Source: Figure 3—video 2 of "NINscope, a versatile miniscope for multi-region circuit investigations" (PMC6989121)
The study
The authors build a small, light head-mounted fluorescence microscope with a built-in accelerometer and use it to record neural activity in unrestrained mice, including with two microscopes on one animal.

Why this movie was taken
It is part of checking image quality and processing in mice carrying two miniscopes. Purkinje cells of the cerebellum express the calcium sensor GCaMP6f (brighter when calcium rises); their dendrites are imaged through a GRIN lens on the brain surface. Top row, same field: raw data (left), after motion correction with NoRMCorre (middle), and demixed signal from CNMF-E, showing only activity in the extracted cell footprints (right). Bottom left: webcam view of the mouse in its home cage. Bottom right: three accelerometer traces (red, green, blue; probably x, y, z, but not labelled here) with a moving vertical time line. Acquired at 30 Hz, played at 1x. No scale bar or clock; a full field is roughly 786 by 502 µm. The exact lobule is not stated.

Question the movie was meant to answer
How steady is the image while the mouse behaves freely, and what do motion correction and segmentation do to the signal?

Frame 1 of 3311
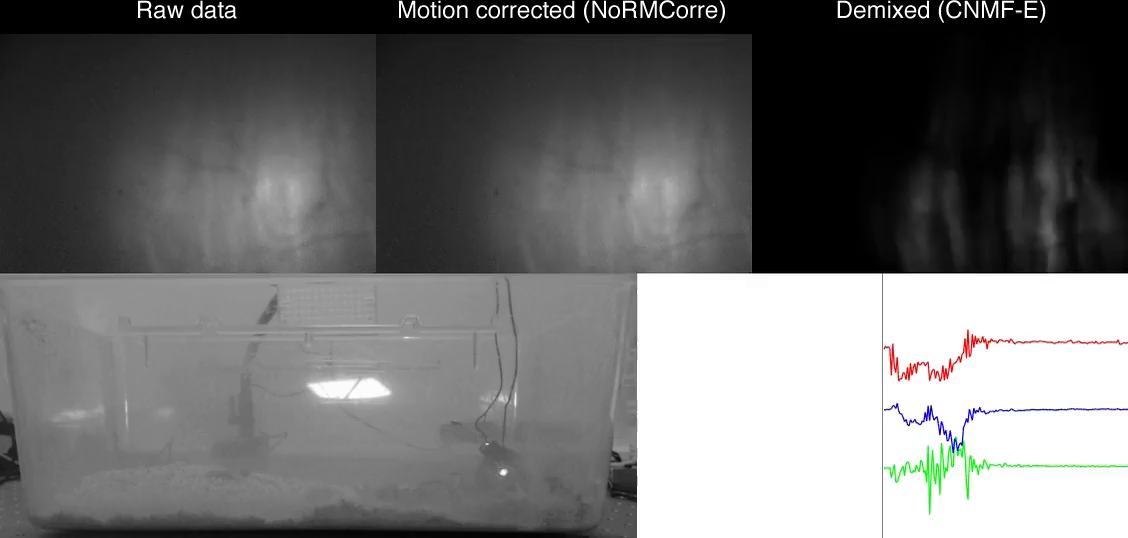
Purkinje cells are the sole output neurons of the cerebellar cortex, and each spreads a flat dendritic tree through the molecular layer. Seen from the surface these trees lie edge-on, so GCaMP6f shows them as the narrow, roughly parallel bands in this field. In other work, a climbing fibre from the inferior olive fires its Purkinje cell about once a second, opening voltage-gated calcium channels across much of the tree. Neighbouring cells often fire together because they share olivary input and olivary neurons are electrically coupled. Parallel fibres, carrying sensory and motor context, usually add smaller, more local calcium signals.

The experiment asks whether these signals can be followed while the head moves, since brain shift could pass for activity.

Several dendritic bands already carry signal in the demixed view, one more strongly than its neighbours, so calcium is unevenly distributed across the cells. One frame cannot separate a fresh rise from a decaying one. The raw field adds a diffuse glow, probably out-of-focus dendrites and neuropil, crossed by dark lines that are probably vessels absorbing light. The tethered mouse is low at one end of the cage; the accelerometer traces just ahead of the time line show a bout of head movement, then near stillness.

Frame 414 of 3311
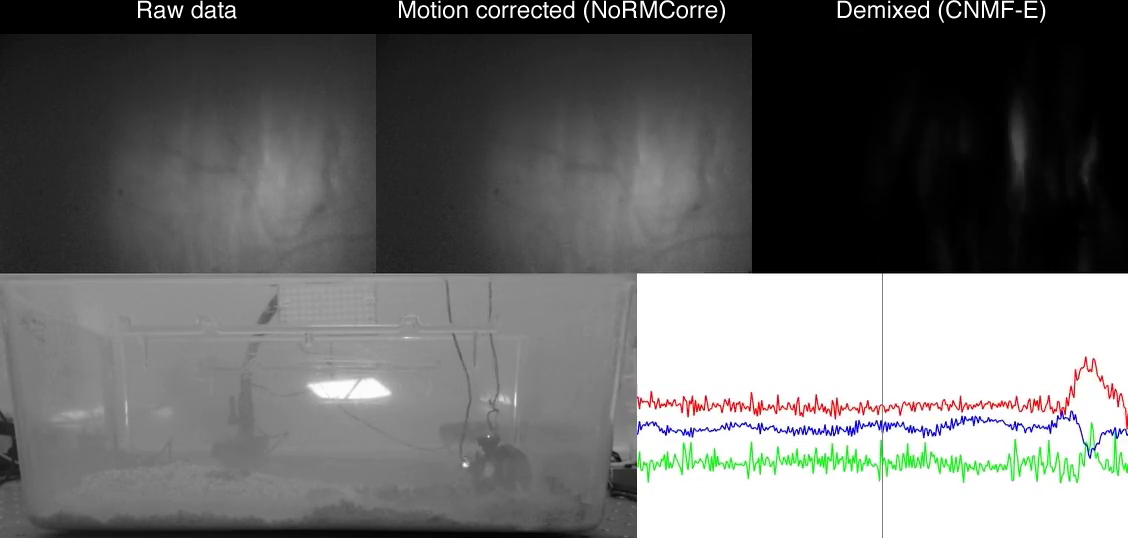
Purkinje cells take turns at first, then fall quiet together as the mouse settles into a hunched bout. A compact cluster flares within 0.2 s and fades by 0.4 s; over the next 10 s strong signals pass between changing groups, notably at about 3.8, 5.8, 7 and 9.8 s. From about 10.4 s only single dendrites flicker, and summed demixed signal drops to less than half its earlier average. In awake mice these dendritic transients halve in about 0.12 s [PMC3411825], so signals seconds apart are separate events, most likely climbing-fibre inputs reaching different small groups of cells.

The mouse paused, then moved its head through several tilts, which appear as shifts in accelerometer baseline because gravity is re-divided among the axes. The 5.8 s flare came while the head was still, the 3.8 s one as vigorous movement began. It is now hunched, its head making small, rapid movements at a steady tilt, perhaps grooming, and the cells stay quiet. Head motion alone therefore does not predict activity; this behaviour probably brings fewer or less synchronous climbing-fibre volleys. The tissue slides only about 4 µm as the mouse hunches, a fraction of a band's width, so brain shift cannot explain the turnover or the quiet.

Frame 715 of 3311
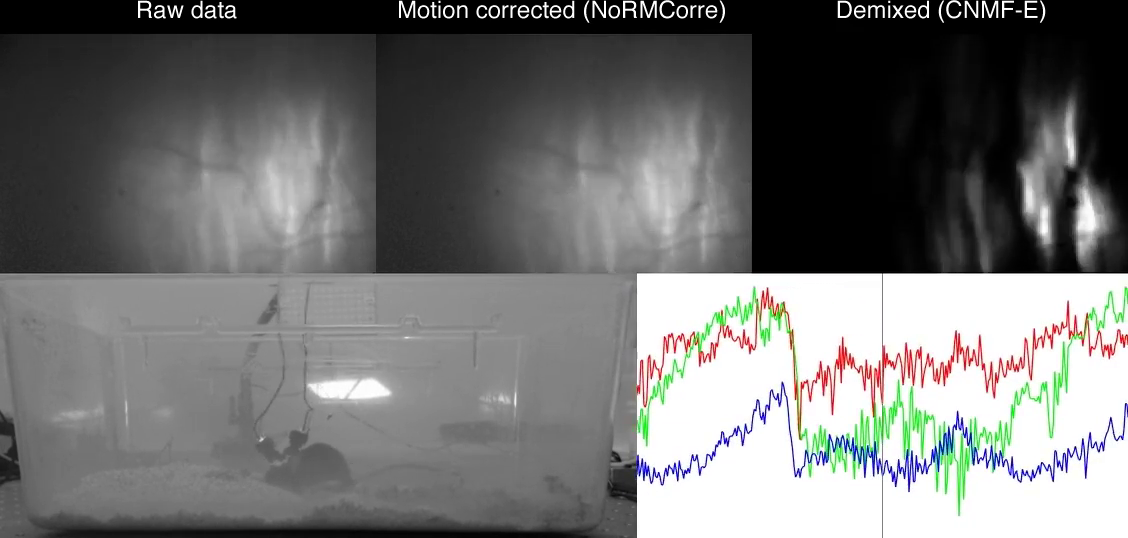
Purkinje cells stay quiet until the hunched bout ends, then wake with head movement and build to strong calcium signals shared by neighbouring dendrites. As the head begins to tilt about 2.4 s in, a broad set flares for roughly 0.4 s. After smaller rounds and a near-quiet moment, another group flares within about 0.2 s of an abrupt tilt change near 5.2 s. As the mouse rears up, a tight cluster of adjacent dendrites becomes by far the brightest so far, clear even in the raw view, then collapses as the mouse drops. With the mouse back on all fours, dendrites across a dark gap, probably a vessel, light next, and the interval ends with both groups bright.

Grouped climbing-fibre input is the likely cause, with closely spaced spikes or added parallel-fibre drive perhaps enlarging the signal. Between the hunch and the rear the vessels slide by less than 10 µm, while the brightening is local, which argues against brain movement as the main source, although a small focus change is possible. The tilt changes and the rear each coincide with activity, but posture, exertion and sensory input all changed together, so no single trigger can be named.

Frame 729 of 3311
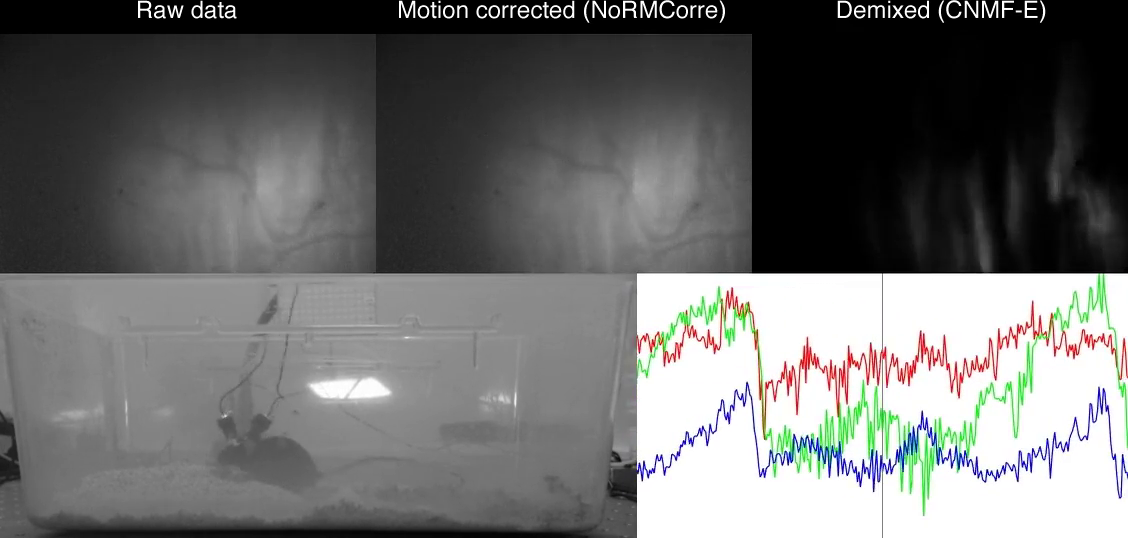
The strong shared calcium signal collapses within about half a second, as expected when a brief burst of input ends and GCaMP6f decays. The dendrites do not dim together. Most of the cluster nearer the middle of the field has faded by about 0.17 s, while the group across the gap is still bright, then falls by about 0.4 s. That second group had already been lit for about 0.6 s before the shared peak, so it was not simply activated later; it probably received repeated climbing-fibre spikes or a stronger final one. Its slower fade does not require different calcium clearance.

A few other bands retain or gain weak signal, including one that was barely visible at the peak, so low-level input to other cells probably continues.

The mouse moves forward on all fours, with small head jitter but no large tilt change. The bright bands also vanish from the raw view while the vessels remain recognisable against a diffuse glow, supporting a real fall in calcium, although a slight focus shift could contribute.

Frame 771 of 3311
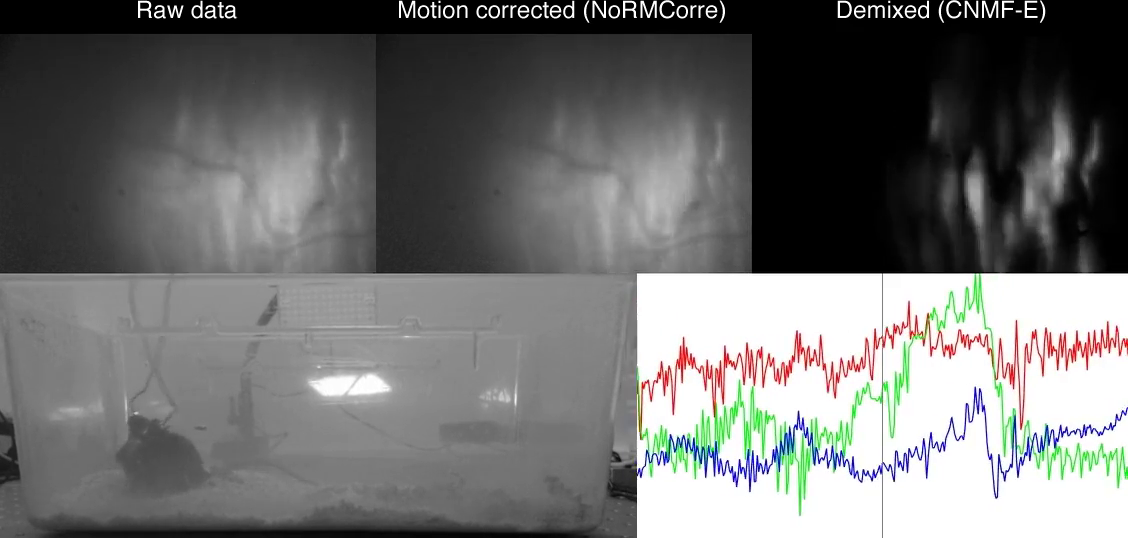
Purkinje cells go through successive rounds of calcium entry, each involving a different mix of dendrites, and end with a broad shared activation. A first round, about 0.33 s in, lights the cluster, a narrow dendrite beside it and the group across the gap. After a near-quiet moment, one band beside the vessel flares in the raw view along with several neighbours. About 0.23 s later it has dimmed and an adjacent cluster dominates; that cluster then fades, leaving a narrow dendrite at the edge of the field prominent. Within another 0.23 s, bands across much of the active field light together.

Such quick turnover fits separate climbing-fibre volleys reaching overlapping groups, probably synchronised most widely in the last one. The vessels stay in place, so image shift explains little of it.

The mouse walks forward, stretches out near the cage end, then gathers itself and raises its head as one accelerometer axis climbs. The broad activation coincides with this second head-up movement, but the earlier flares came during walking, before the tilt, so posture alone is not the trigger.

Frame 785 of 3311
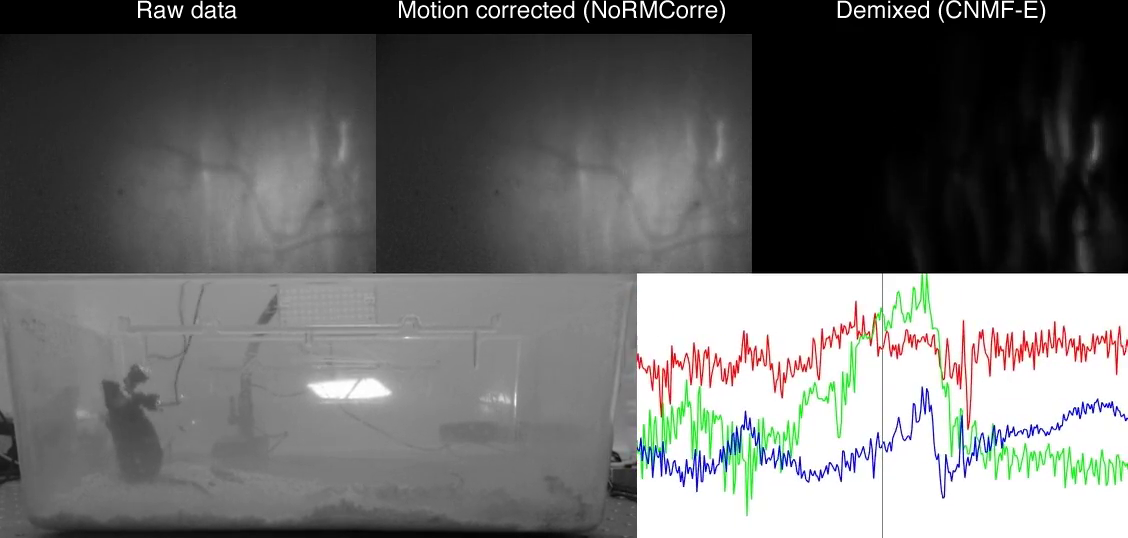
Purkinje cells lose the broad shared activation in two steps as the mouse rears again. Calcium dims across most of the group within 0.07 s, although some bands nearer the middle hold on or brighten. About 0.17 s later, a dendrite in the cluster across the gap flares with weaker neighbours. By 0.47 s most bands are nearly dark. The second flare is probably a fresh climbing-fibre volley reaching a smaller group, since decay alone would not re-brighten one dendrite.

The narrow dendrite at the edge stays lit throughout and ends as the brightest, suggesting repeated input to that cell, or slower calcium clearance.

During the flare, a band beside the vessel is bright in the raw and corrected views but modest when demixed, so demixed brightness is not a direct calcium scale.

The mouse is upright with its head still tilting as the signal falls, whereas the first rear accompanied strong activity. Rearing posture alone therefore does not sustain the response. The vessels stay recognisable and nearly in place, so sideways image shift explains little of the loss.

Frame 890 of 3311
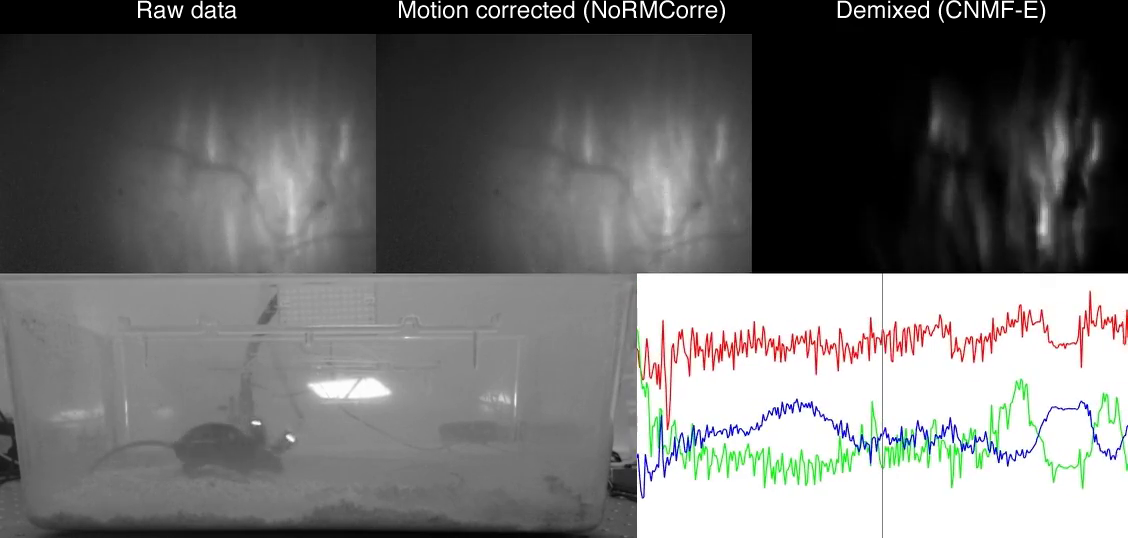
Purkinje cells are almost silent at the top of the rear, then take in calcium strongly as the mouse drops back to the cage floor. With the animal at full stretch, most bands are dark. About 0.6 s later it is down, the accelerometer shows sharp jolts and a steep tilt change, and one compact cluster flares, clear even in the raw view. Over the next 1.2 s the strong signal passes to other dendrites, fades to a weak remnant, then returns more moderately across a broader set, including bands that had been dark, as the mouse stretches forward.

Descent and landing bring abrupt vestibular, body-sense and motor signals, which could drive synchronous climbing-fibre volleys; the later rounds probably reflect further volleys during turning and stepping. The jolt could briefly change focus, but strong signal outlasts it and moves between bands while the vessels stay nearly in place, favouring real calcium entry. Timing within the rear may therefore matter more than upright posture, though two rears cannot establish this.

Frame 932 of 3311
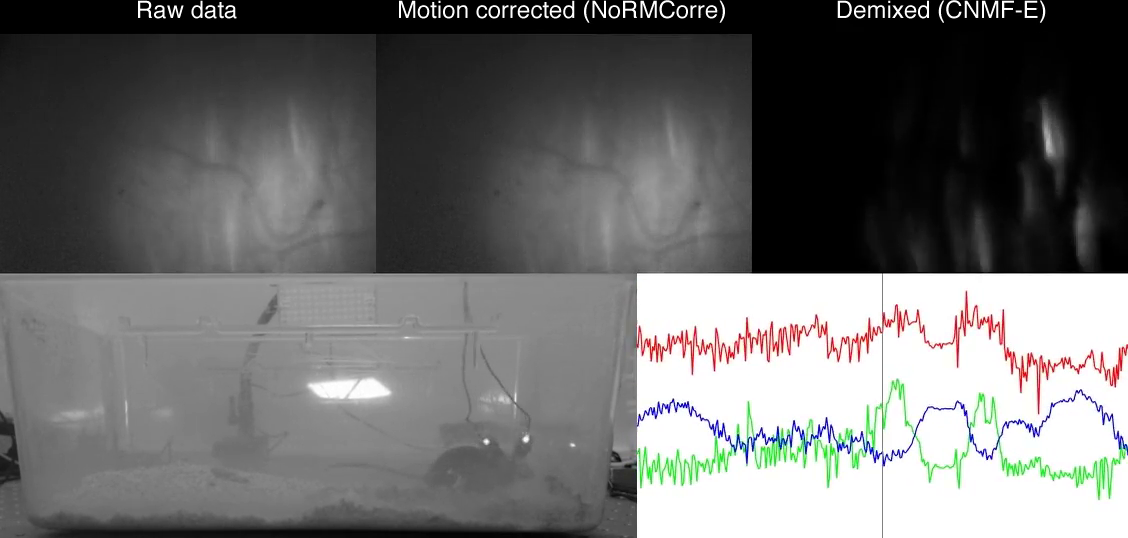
Purkinje cells stay active throughout a walk across the cage, taking in calcium in rapid rounds that recruit different neighbours. Within 0.23 s signal spreads to several separated bands; a compact cluster beside the vessel then becomes the brightest and is still strong 0.23 s later, though with a different shape, as bands farther away light up. By 0.23 s after that it has largely faded. One adjacent dendrite and a few others then brighten, and the interval ends with a narrow dendrite dominant and most of the field dim.

The cluster's persistence probably reflects closely spaced climbing-fibre volleys reaching overlapping cells, perhaps with added parallel-fibre drive. In other mouse studies, locomotion increases climbing-fibre coactivation.

The accelerometer shows continual jitter with little baseline change during most of the walk, so strong activity needs neither rearing nor landing. Signal has already dropped as a new head tilt begins. The vessels stay nearly in place while the active bands change, which argues against image shift. Stride phase cannot be resolved here, so locking to individual steps remains untested.

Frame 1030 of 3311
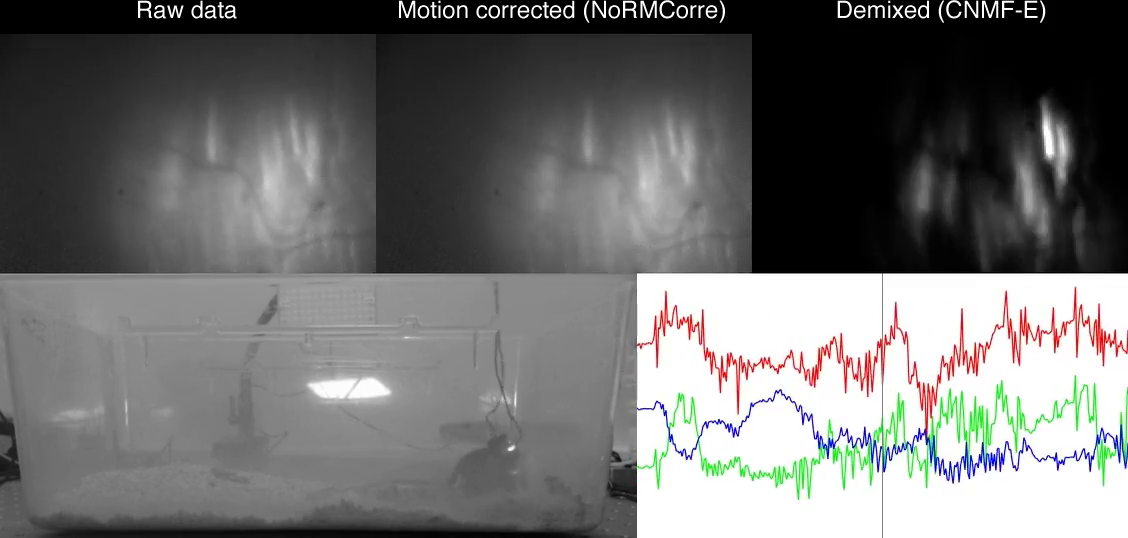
Purkinje cells pass calcium between a few dendrites as the mouse slows its head movements, fall nearly silent, then recover with strong entry across many dendrites. The head makes large but mostly smooth tilts, including a brief still plateau. One narrow dendrite stays bright for the first 0.4 s, signal then shrinks to a few bands, and the cluster and several separated bands flare together about 1.8 s in. Near the peak of a slow tilt, about 2.2 s in, the demixed field is almost dark. The narrow dendrite relights within 0.2 s, a cluster follows, and by 3.3 s strong signal has spread toward the middle, clear in the raw view too.

Climbing-fibre volleys probably recruit first one group, then a wider one. The recovery comes as head jitter returns and the mouse moves at the cage end, though the earlier flare came during smooth tilting, so rapid movement is not required.

The dendrite across the vessel gap brightens again and again, darkens with the others at the silence and relights about 0.4 s later, which favours repeated input over unusually slow calcium clearance. The vessels hold their place through both silence and recovery.

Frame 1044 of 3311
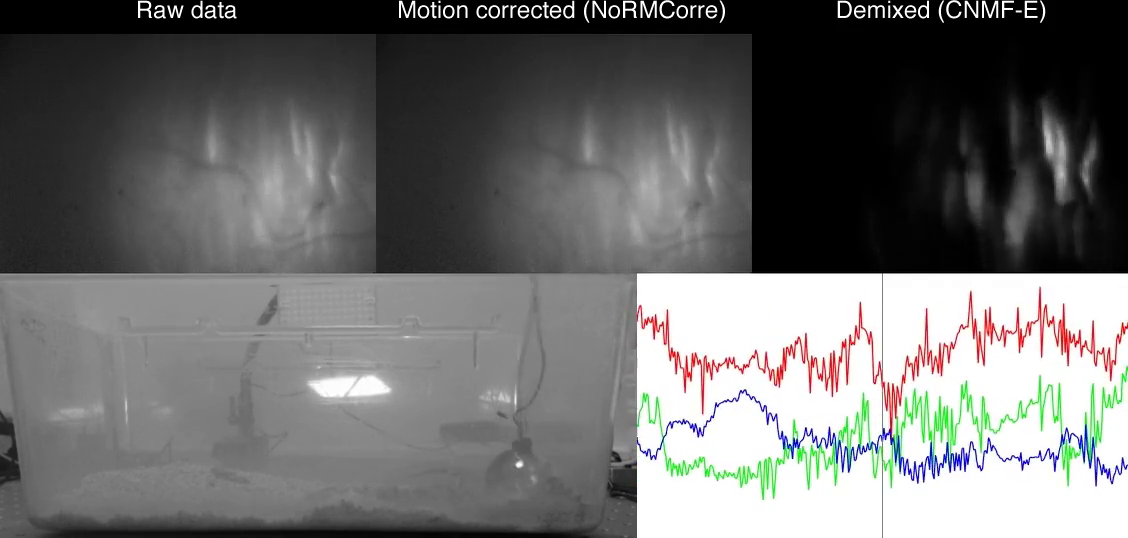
Purkinje cells hand the calcium signal from one set of dendrites to another within half a second, while one compact cluster stays active. By 0.23 s the bands nearer the middle have nearly gone dark and a narrow dendrite beyond the cluster has lit. By 0.4 s neighbouring middle bands that had been faint are bright, along with a broader patch beside the cluster. The cluster dims somewhat but remains the brightest. This fits one climbing-fibre volley decaying while a second reaches different cells, with the cluster probably receiving both.

The mouse turns its body at the cage end as one accelerometer axis peaks and then drops steeply into rapid jolts. The changing head and body signals could recruit new olivary groups, but a single turn cannot show this. The vessels hold position, so a sideways slip onto neighbouring bands is unlikely.

The band above the vessel stays bright in the raw view yet faint when demixed. It had gone dark with the rest of the field about 1.4 s earlier, so its light is mostly calcium signal rather than resting fluorescence; CNMF-E follows it but displays it weakly.

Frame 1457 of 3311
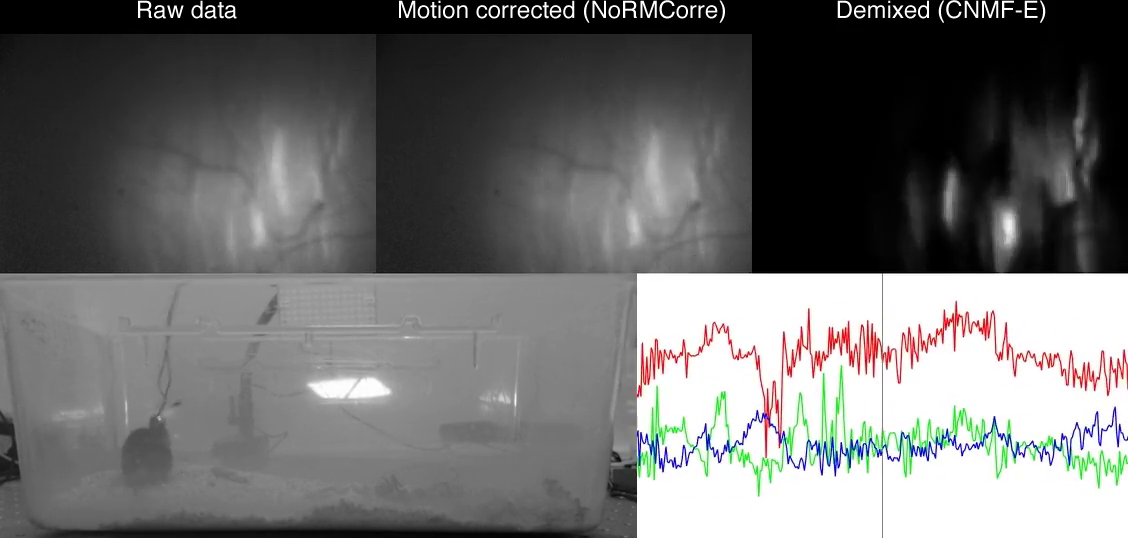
Purkinje cells alternate between broad, strong calcium entry and near silence many times over about 14 s. Some 2.2 s in, the demixed field is almost dark although the head is jittering; within 0.6 s much of the active field flares as the mouse begins to raise its head, and signal then weakens at the top of a rear. Two of the strongest rounds follow, a broad one near 6.2 s during a steep tilt and a cluster-led one near 8 s as the mouse turns to cross the cage. While it walks, the edge dendrite stands out. At the far end the cells flare several more times while it crouches, yet drop to near silence about 12.4 s in, before several separated dendrites brighten as it turns.

Climbing-fibre volleys probably recruit these changing groups. Strong rounds occur in rearing, turning, walking and crouching, so none of these is a requirement.

The band above the vessel keeps flashing until about 6.5 s, then stays at baseline. That cell has probably lost its strong input, though a slow focus change could contribute. The vessels shift by only a few micrometres, most at the top of the rear.

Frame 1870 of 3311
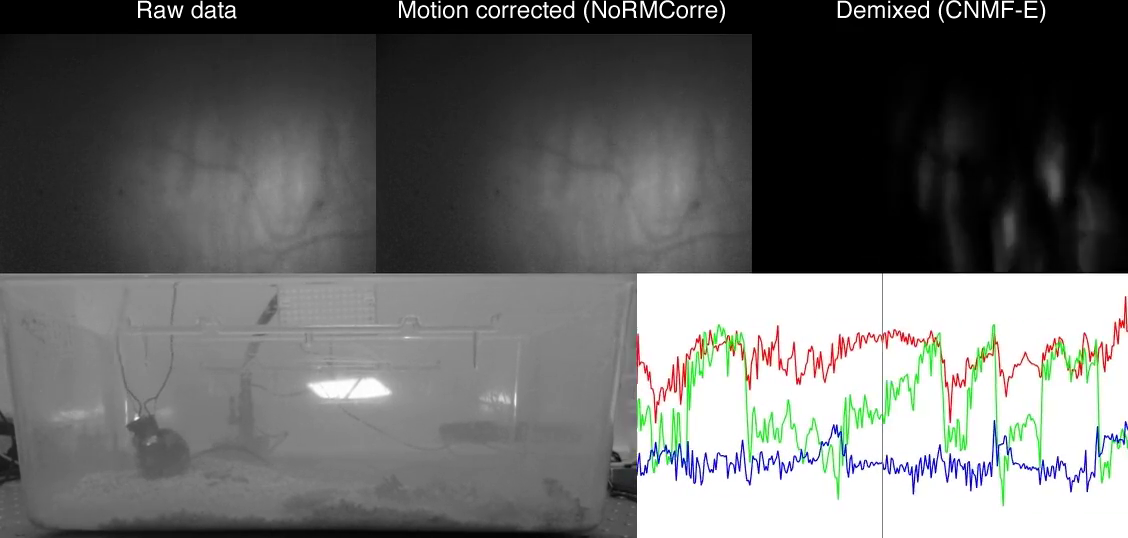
Purkinje cells swing between near silence and strong grouped calcium entry over about 14 s, with two standout episodes. The cluster flares again 0.7 s in, then the field is nearly dark by 1.3 s as the mouse crouches. From about 3.1 s, as the head begins to jitter vigorously and the mouse turns and sets off, the cluster brightens repeatedly for over a second while other bands come and go. Activity is moderate as it crosses, stops briefly and turns back; one cluster flare follows at 9 s. The largest shared signal comes near 11.7 s, while it walks and just before it raises its head, and nearly vanishes about 1.2 s later.

These bright groups also stand out in the raw view, so they are not products of demixing. Synchronous climbing-fibre volleys are the likely cause; their clustering around setting off and walking favours locomotion, but vigour does not set their size reliably. Activity ends weak as the mouse sits with its head tilting slowly and little jitter.

One band just above the vessel flashes in the raw view for about 0.2 s near 6.9 s, yet is faint when demixed, so CNMF-E probably captures it poorly. The vessels stay nearly in place.

